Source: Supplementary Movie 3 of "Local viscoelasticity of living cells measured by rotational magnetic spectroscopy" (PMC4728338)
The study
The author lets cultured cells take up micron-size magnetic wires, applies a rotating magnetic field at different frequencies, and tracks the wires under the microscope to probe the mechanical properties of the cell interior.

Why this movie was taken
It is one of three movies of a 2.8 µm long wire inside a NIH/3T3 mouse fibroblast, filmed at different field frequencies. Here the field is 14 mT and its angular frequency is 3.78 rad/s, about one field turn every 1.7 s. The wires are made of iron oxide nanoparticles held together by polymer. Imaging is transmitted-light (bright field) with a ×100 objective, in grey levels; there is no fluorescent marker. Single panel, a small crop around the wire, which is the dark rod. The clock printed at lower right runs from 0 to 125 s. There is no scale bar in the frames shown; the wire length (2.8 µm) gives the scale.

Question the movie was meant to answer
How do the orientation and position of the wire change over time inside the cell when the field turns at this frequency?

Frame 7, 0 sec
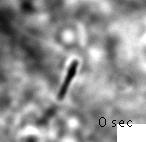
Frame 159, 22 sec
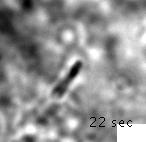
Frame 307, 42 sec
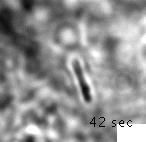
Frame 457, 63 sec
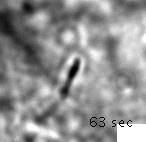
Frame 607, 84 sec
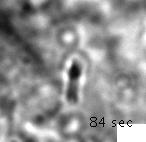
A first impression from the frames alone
The cytoplasm seems to flow several times more easily around the wire while it is away from its original site. Near its starting position the wire drifts slowly: net roughly 35° in the first 22 s, almost none at 63-88 s, and about 35° at 84-106 s. While it is displaced by up to nearly 1 µm, or on its way back, it turns through roughly 300° between about 26 and 63 s. The same torque and frequency act throughout. The swing per cycle stays about 60-75°, so the short-time stiffness changes little while slow flow changes several-fold. This suggests long-time viscosity or crosslink lifetime varies over less than a micron, perhaps because the wire leaves a tangled pocket for a more fluid one. Time-dependent cell activity could do the same, since there is only one excursion.

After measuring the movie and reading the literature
A wire circles sideways while turning in a cell
In one recording, a magnetic rod inside a fibroblast turned about four times faster for half a minute while sliding once round a circle about 0.7 µm wide; whether that place was more fluid cannot be decided from four return visits that disagree.

Against the claims first: there is one excursion, in one of three movies. The deciding test, moving a wire back and forth between sites, cannot be run on these files, and the accidental return visits disagree.

The first reader saw a magnetic wire in a fibroblast turn much faster while away from its starting site, and proposed that the cytoplasm there flows more easily. The faster turning is real. Net drift was 1.9°/s before, 7.7°/s during 25-62 s, then 0.2 and 1.4°/s, with swings near 60°. The background is still. But the rate varies three-fold inside the excursion, and fast turning returns at 116-122 s.

Is place the cause? The wire came back within 0.12 µm of an earlier position four times. One site was fast on both visits (13.3 and 7.7°/s), one was fast and then stopped (6.8 and -0.1), and two are weak tests. At a looser 0.2 µm, the start site was slow both times. Place is therefore neither shown nor excluded; orientation and elapsed time fit about as well.

The size is also uncertain. Far above the critical frequency, turning rate varies roughly as the inverse square of viscosity (inference from equation 3), so a four-fold rate needs about two-fold viscosity: fitted critical frequencies are 0.50 and 1.00 rad/s. The whole-movie rate, 0.064 rad/s, is about twenty times the paper's prediction, 0.003, so applying the formula is doubtful.

The shape of the excursion is clearer. The wire slides lengthwise round a circle of 0.36 µm radius, staying tangent to it (R² 0.95). None of 4000 random smooth paths fits as well, and each half of the loop predicts the other. Within single cycles it also swings about a point on that side. So turning and displacement look like one linked motion. What links them is untested: off-centre attachment, a curved boundary, or transport.

Much counts against a general rule. Neither other movie shows the circle (0 of 2). After 62 s the pivot moves, and the earlier fit does worse than a constant. The second fast burst is only 24% lengthwise, and at 57-59 s the wire turned quickly while nearly still.

The source paper suggests time-dependent viscosity but says wires stay in place; its cell figures and Supplementary Fig. 9 show no position trace. Linked turning and movement is known for motor-driven rods and phagosomes. Next: track position with angle in all asynchronous recordings and reverse the field, to see whether the loop reverses.

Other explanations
1. Site-dependent long-time viscosity (first reader): 20%. For: displacement rho 0.45; 1 of 4 returns fast both times, and the start site slow both times. Against: 1 of 4 returns clearly discordant (6.8 versus -0.1°/s); 0.46 µm away at 89-115 s yet 1.4°/s. One excursion cannot settle it.

2. Cytoplasm changing in time (cell activity, crosslink release): 30%. For: the discordant return; the source paper proposes it for scatter. Against: does not by itself predict a circle. No measure of activity here.

3. Sticky range of orientations: 25%, can coexist. For: slow sectors similar on two passes (about 81 to 41° and 97 to 51°); orientations 180° away are not slow, which argues against an uneven field. Against: two passes only, dwell correlation 0.61, p 0.08. Orientation and place are tied together, so this and rival 1 are hard to separate: the discordant return also differs in mean orientation, 118 versus 94°.

4. Active transport carrying and turning the wire: 15%. For: mean signed lengthwise speed 0.054 µm/s at 24-61 s. Against: no track or motor seen; untested.

5. Tilt or refocusing: <10% for the turning. Refocusing occurs, but the wire looks in focus in both fast and slow periods. Tilt was not measured and may affect the held state.

6. Frame sampling: about 3.2 decoded frames per swing give a ripple of about ±5°/s; handled with three harmonics and 6 s windows.

Percentages are not exclusive.

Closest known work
Nearest: PMC4728338 (source, opened). Same quantity, and time-dependent viscosity already suggested. Left as new: the excursion itself, its circular shape locked to orientation, and conflict with 'punctual' wires, in one movie.

PMC13733821 (opened, passages): same wire method in MDCK cells; averages by cell density, no circling wire in passages read.

PMC9512794 (opened, passages): phagosomes whose turning and movement were recorded together, fast under microtubule transport and lost with nocodazole. Differs: motor driven, no external torque.

PMC9767927 (opened, passages): kinesin-coated gold nanorods show yaw locked to an orbit around a microtubule, in vitro. Similar: rotation phase-locked to an orbit. Differs: motors, helical orbit, no cell.

PMC5638882 (opened, passages): nanorod cargo turns during a pause, then moves. Differs: nanoscale, no torque.

PMC10209042: search abstract only; cell mechanics depend on metabolism.

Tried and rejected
Withdrawn after checking: 'same place, uncorrelated rates, 114 pairs' as a refutation, since these are 4 return visits that split; and the partial correlation argument, which is circular if the motions are linked. Speed equal to 0.36 µm × rate (ratio 1.02) is partly built in once the circle fits and is not counted as separate evidence.

Dropped: centre from detected wire ends, which failed when half the wire faded; its correlations were weaker (speed 0.34, displacement 0.14). Lead-lag used only that centre, peaked at zero lag. Movie 1 line-pivot fit invalid (windows span too little angle); centre used instead. Uneven field as cause of the slow sector. One fixed pivot for the whole movie. Movie 2 as a replicate of the circle.

